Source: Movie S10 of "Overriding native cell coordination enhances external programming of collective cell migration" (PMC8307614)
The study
The authors culture monolayers of primary mouse keratinocytes, vary cell–cell adhesion through calcium level, blocking antibodies or calcium chelation, and test how the tissues respond to a direct-current electric field (electrotaxis).

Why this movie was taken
It is an in vitro wound-gap test. Top row, labelled Unstimulated: high-calcium monolayers without a field. Bottom row, labelled Stimulated: monolayers cultured in high calcium, treated with 20 µM BAPTA (extracellular calcium chelator) for 1 h, stimulated at 2 V/cm in low-calcium medium for 12 h, then kept without field in high-calcium medium for 14 h. The field is convergent: negative electrode at the centre, positive electrodes at the periphery. Each row shows tissue on either side of a central gap. Images are greyscale fluorescence; the label is not stated in the text available. A red circle marks when the field is on. The printed clock runs from 0 to 1620 min, about 10 min per frame. Scale bar 500 µm.

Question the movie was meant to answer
How do the tissue edges and the gap between them change over time with and without this treatment?

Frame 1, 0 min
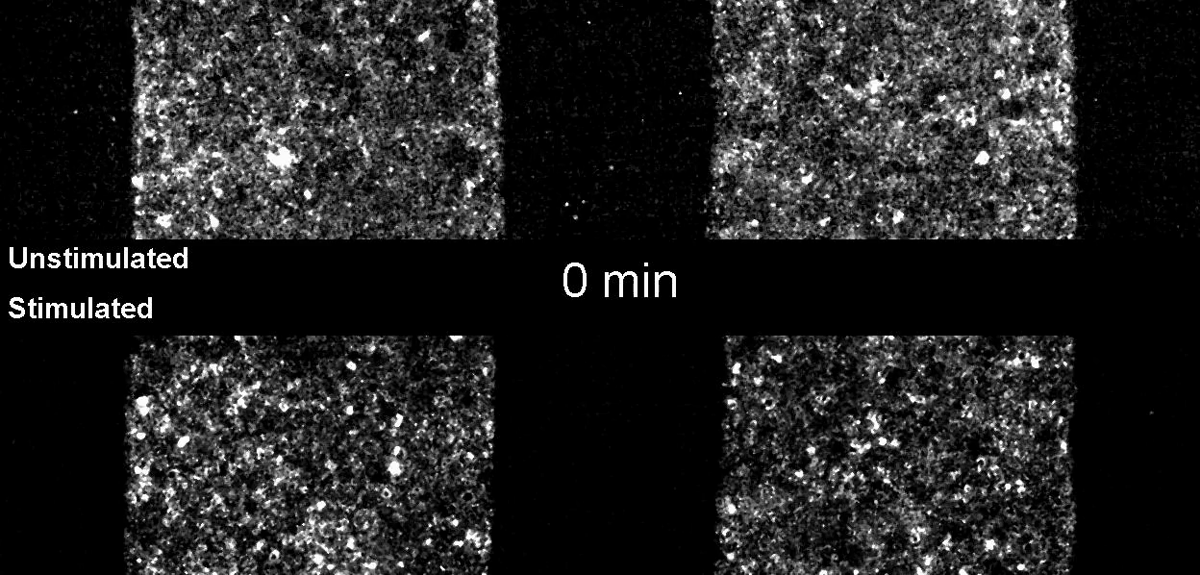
Four confluent sheets of primary mouse keratinocytes sit in facing pairs, each pair separated by a cell-free gap that stands in for a wound. In high calcium, keratinocytes join through E-cadherin adherens junctions and desmosomes, with extracellular calcium holding the cadherins in their adhesive shape. These junctions let a sheet pull and move as one, but from other work they can also resist an imposed direction. Edge cells facing free space normally extend lamellipodia and crawl in, drawing followers behind them. Keratinocytes also sense direct-current fields and migrate toward the cathode (PMC10349865). With the cathode at the centre, both treated sheets should be driven into the gap. The test is whether loosening junctions with BAPTA and low calcium lets the field steer the tissue, and whether restored calcium then lets the two sides join into one sheet.

At the start neither pair has advanced: the edges are nearly straight, the gaps are empty of tissue, the treated gap is slightly wider (by under a tenth), and no field marker is showing. The treated sheets look grainier, with more distinct bright cells and dark patches than the more even control. This is weak evidence for loosened junctions: in the study's other recordings of BAPTA-treated sheets, tissue texture changes only over the hour before the field, so uneven labelling is as likely.

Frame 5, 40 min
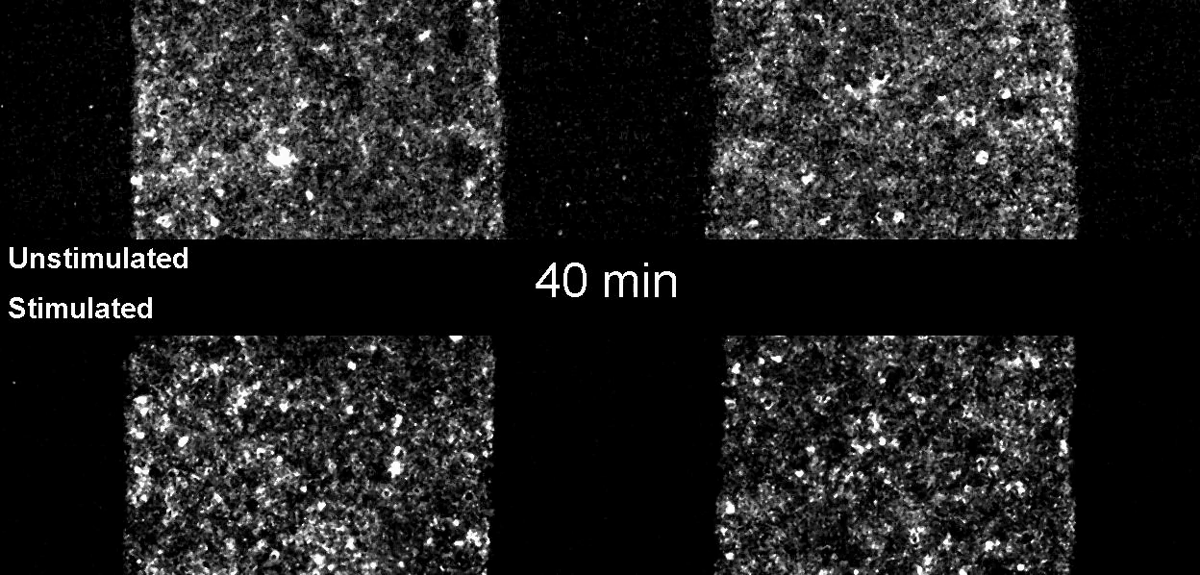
Neither pair of sheets has visibly advanced in these 40 minutes. Edge cells hold their starting line on both sides of each gap, and individually recognisable bright cells inside the sheets keep nearly the same positions. The field marker is still absent, so this is a baseline without an imposed direction. The printed clock runs about an hour longer than the 12 h of field plus 14 h of recovery, so the field probably comes on at around 60 minutes.

The treated sheets remain grainier than the control, but their edge cells have not scattered into the gap. If their junctions are already weakened, that alone has not dispersed the tissue or driven it forward over this time. Free space alone has not yet produced a clear advance in the control either. Edge cells may be extending lamellipodia, which typically precedes crawling, but such protrusions are too fine to resolve here.

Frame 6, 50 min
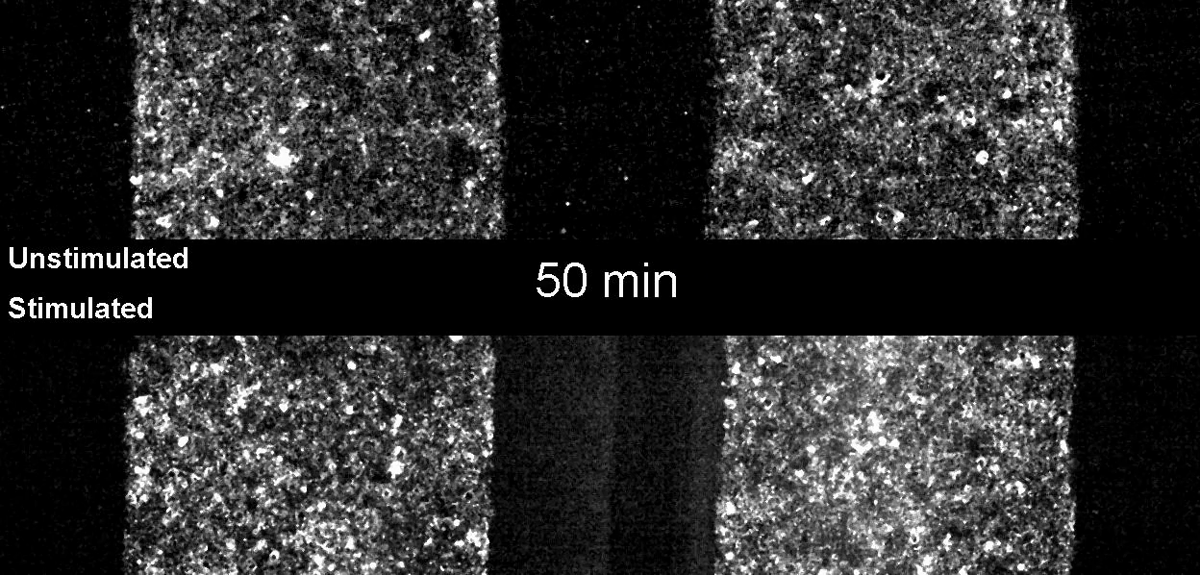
Neither pair of sheets has advanced in these 10 minutes, and the field marker is still absent, so the keratinocytes remain in their pre-field baseline. In the treated sheets, recognisable bright cells near the gap and deeper inside keep their positions relative to one another, and both facing edges hold their line. The control edges are likewise unchanged.

The treated tissue looks brighter, especially the sheet on one side of the gap, but the cell-free gap brightens too, so this is most likely a background or illumination change rather than cells gaining label, spreading or entering the gap. Dark patches between cells also look partly filled without the cells moving, so the graininess noted earlier depends on imaging conditions and is weak evidence for loosened junctions. Whatever chelation has done to cadherin adhesion, the treated cells are still holding together as sheets, with no visible directional bias before the field.

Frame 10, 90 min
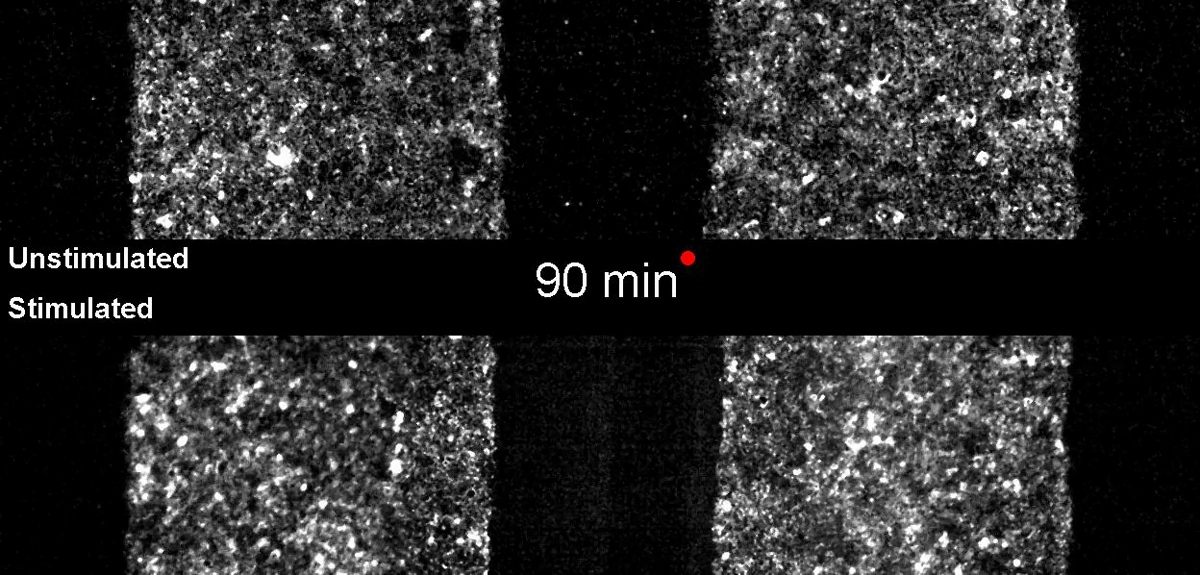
The field comes on at 60 min, as predicted, and by 90 min the treated keratinocytes have begun to move toward the cathode. Cells inside the two sheets hold their relative positions until about 70 min, then shift in opposite directions, each toward the shared gap, within 10 to 20 min of switch-on. The convergence is still tiny, about 2% of the gap width, but it is shared by front, middle and rear of each sheet and absent in the control. The outer, anode-side edge of one treated sheet has also drawn in slightly, while the control edges creep outward a little.

The short delay probably reflects cells polarising. From other work, electric fields redistribute charged membrane proteins and keratinocyte direction depends on PI3K signalling (PMC10349865); cells must also remodel adhesions before a sheet can be displaced. Parts of the treated tissue now look blurred, with a sharp boundary typical of a focus difference between image tiles, so this is not evidence of cells separating or rounding.

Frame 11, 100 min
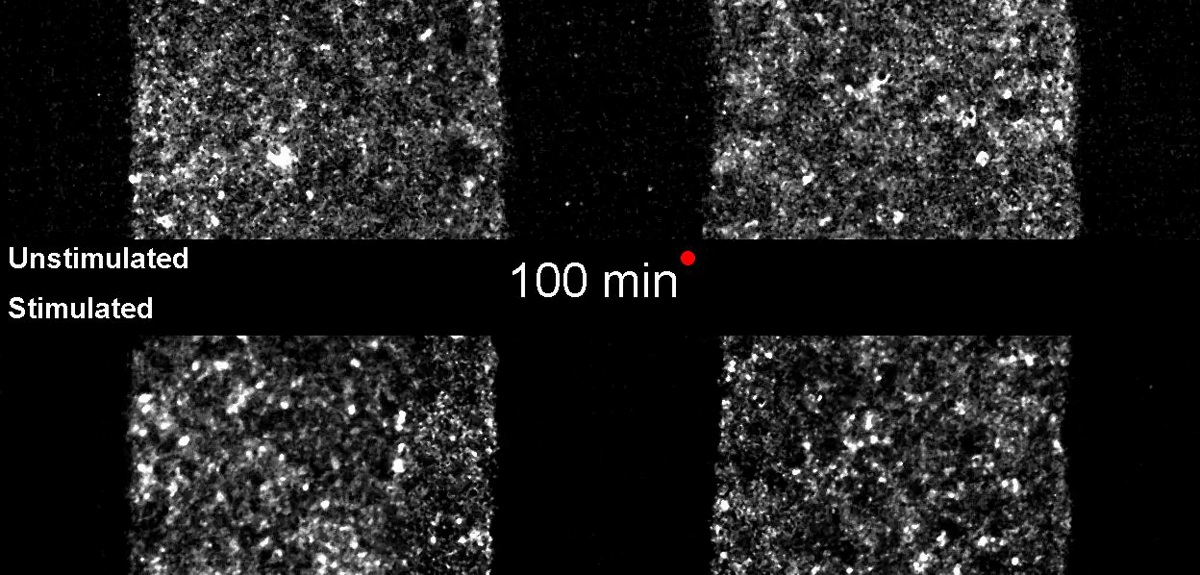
After about 40 minutes of field, the treated keratinocytes are moving toward the cathode and gathering speed. Cells inside the two treated sheets shift in opposite directions, each toward the shared gap, by more in this 10-minute step than in the one before, and they keep their neighbours. Stage drift would carry both sheets the same way, so converging shifts show a directional response. The facing edges have hardly advanced, because the total displacement is still only about 2% of the gap width on each side.

Probably, many cells are polarising individually, with weakened cadherin contacts putting up less resistance. The speed-up is similar near the front, in the middle and near the rear, with no sign that motion starts at the gap edge and spreads backward. The control interiors do not move over these 10 minutes.

The treated tissue looks darker and patchier, but its gap background dims as well, so this is an imaging change and not evidence that cells have separated or been lost.

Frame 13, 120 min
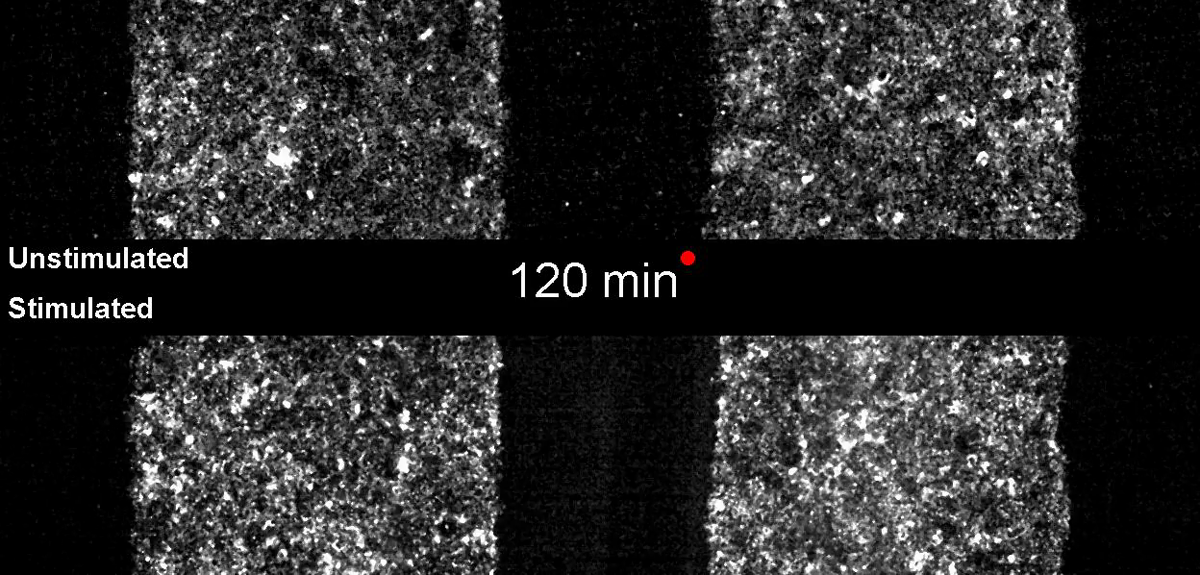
The treated keratinocytes now converge on the central cathode faster than at any time so far. About an hour into the field, cells in both sheets step toward the gap at a pace that would close roughly 14% of its starting width per hour, while control interiors stay still. A recognisable cluster of bright cells deep in one sheet steps gapward over successive frames, and bright cells in the facing sheet move the opposite way, so stage drift cannot explain it.

Points close to the front, in the middle and near the rear have travelled nearly the same distance, which suggests that interior cells respond to the field themselves, as expected for a cue that reaches every cell, although traction from neighbours could contribute. The cluster travels without obvious dispersal, so either residual contacts hold it together or loosened cells move in parallel because they share one direction. The facing edges have advanced only slightly, leaving the gap about nine-tenths of its starting width.

The treated texture is finer than in the focused frames before the field. Cells drawing in as contacts loosen could cause this, but refocusing and haze leave it uncertain; it does not suggest junctions re-forming.

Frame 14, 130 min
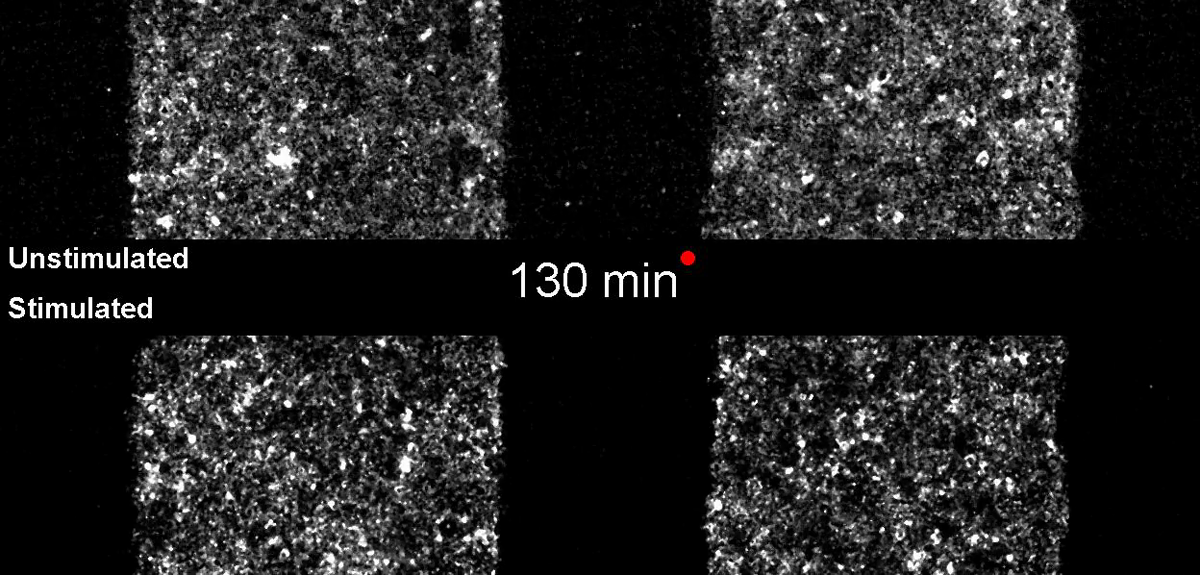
About 70 minutes into the field, the treated keratinocytes keep migrating toward the central cathode from both sides. In one sheet, the bright cluster deep inside, a ring-shaped cell farther back and several cells between them all shift slightly toward the gap by similar amounts. In the facing sheet, a bright cluster steps the opposite way. Control cells stay essentially in place, so the convergence is now sustained.

Because cells at different depths move together and largely keep their arrangement, the sheet is probably not being towed by its front alone: a towed sheet should stretch behind its leaders. Each cell probably reads the field and crawls on its own traction, with parallel motion limiting separation even if cadherin contacts are weak. The facing edges gain very little and the gap remains nearly full width.

The darker spaces among treated cells come with a loss of background in the gap, so they do not show junctions opening.

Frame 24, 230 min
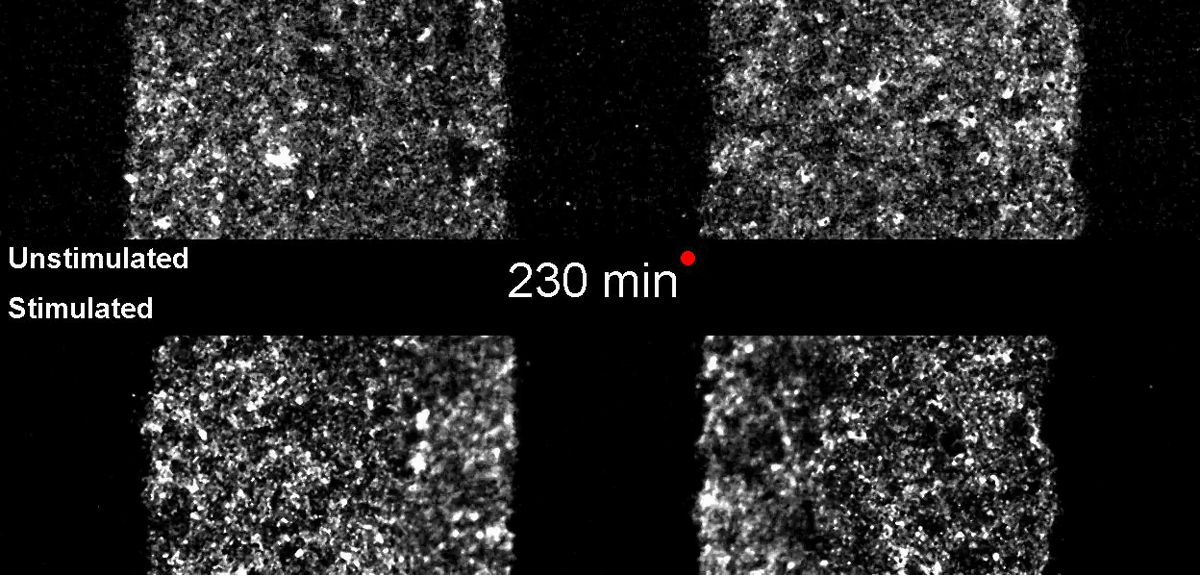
The treated keratinocytes now carry their whole sheets toward the central cathode, and the gap has narrowed to about four-fifths of its starting width, but they have slowed. Cell speed falls by roughly half between 130 and 200 min and then levels off, although the field is constant. This resembles the excitation and partial adaptation described for kidney epithelial sheets in a steady field (PMC11186957); growing drag between neighbours could also contribute. In each sheet the gap-facing edge advances while the anode-side edge retreats inward by a similar amount, and interior cells travel about as far, so sheet width stays nearly constant. Rear cells give up free space they could have invaded, which argues that the field overrides the usual outward crawling at that edge.

The control sheets spread instead. Their edges creep outward on both sides while central cells stay put, as expected when mainly edge cells respond to free space, probably by lamellipodial crawling. Their gap narrows too, but much less.

The treated fronts still advance together, without obvious scattering. The coarse texture near the gap from 210 min is defocus, not cell swelling or junction change.

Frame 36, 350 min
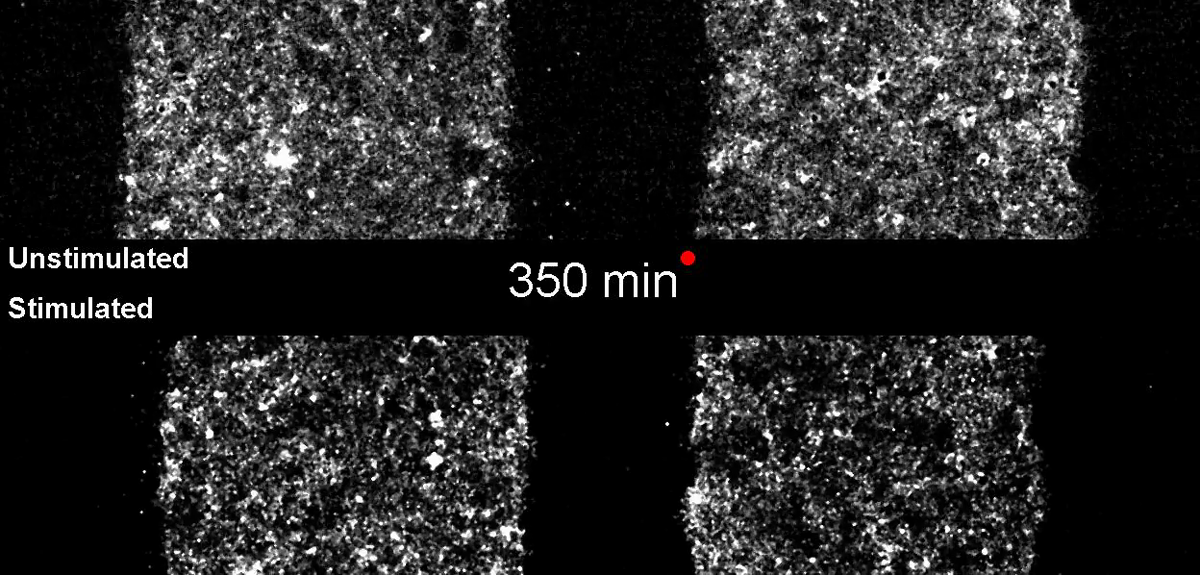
The treated keratinocytes keep carrying both sheets toward the central cathode at a steady pace, now nearly five hours into the field. Their speed holds at the lower level reached after the first two hours, about half the early peak, so no further adaptation shows over this interval. In each sheet the anode-side edge withdraws about as far as the gap-facing edge advances, and the bright pair of cells inside one sheet travels a similar distance without separating. Followers are not left behind, as expected if each cell renews its cathode-facing polarity while the field persists. A few bright specks remain just outside one trailing edge. They could be stragglers or detached fragments, but the rear has not broken up.

One treated front is becoming uneven, with a stretch of cells bulging into the gap, probably because local speeds differ and weak junctions even them out poorly.

The control sheets widen only slightly and their central cells stay put, so the treated gap is closing faster. The tissue near the treated gap is back in focus and looks continuous, supporting the earlier defocus reading.

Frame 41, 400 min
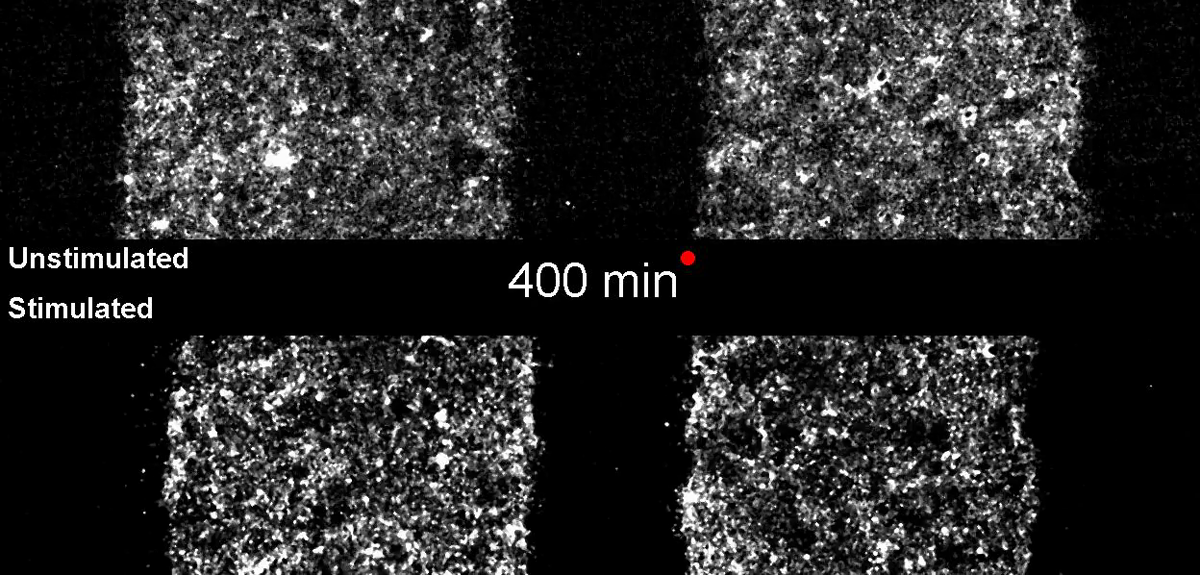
The treated keratinocytes keep converging on the cathode without visibly slowing, so their directional response still holds nearly six hours into the field. In one sheet, the bright pair of cells advances in small steps from frame to frame and stays paired, while the front gains and the anode-side edge gives up similar distances. The facing sheet shifts the opposite way, and its bulging stretch of front stays ahead. The bulge is therefore carried along with the sheet and does not run away from it as a leader-driven finger would.

A few small bright specks sit just beyond the first sheet's front. They may be weakly attached edge cells or debris, but the front stays coherent. Dark pockets inside both treated sheets look sharper even as neighbouring cells brighten. Some could be small openings where weak contacts give way under uneven motion, though contrast is changing too.

Control interior cells stay in place and their edges barely advance, so the treated gap alone narrows measurably here.

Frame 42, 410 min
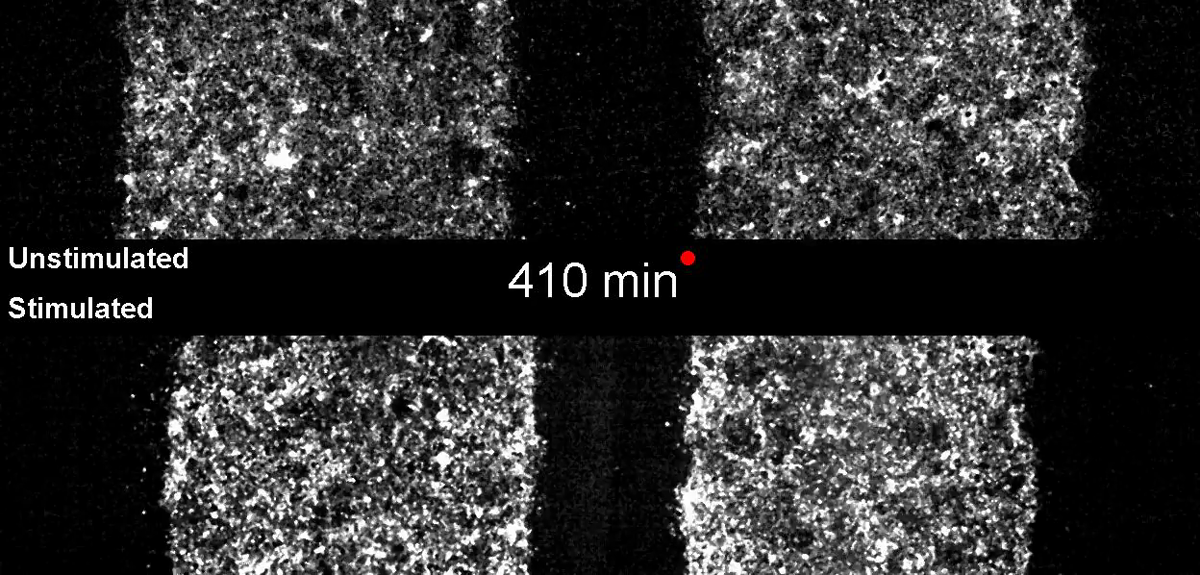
The treated keratinocytes show little new displacement in these 10 minutes. Recognisable bright cells in each treated sheet shift at most very slightly toward the gap and keep their neighbours. That fits continued cathodal crawling, but one step this small cannot show any change in speed. Both fronts hold their shape, including the bulging stretch, and control interior cells stay in place.

The treated tissue brightens and its dark pockets fill with dim, textured signal, but the cell-free gap brightens too, so this is an imaging change, not cells spreading or junctions re-forming. It also corrects the 400 min suggestion that some pockets were openings: most probably hold dimly labelled cells lost in the darker frame. One or two patches behind the bulging front stay relatively dark and could still be thin or sparse areas. Probably the weakened contacts still keep most of the sheet continuous, or field-aligned crawling leaves neighbours little relative motion to pull them apart.

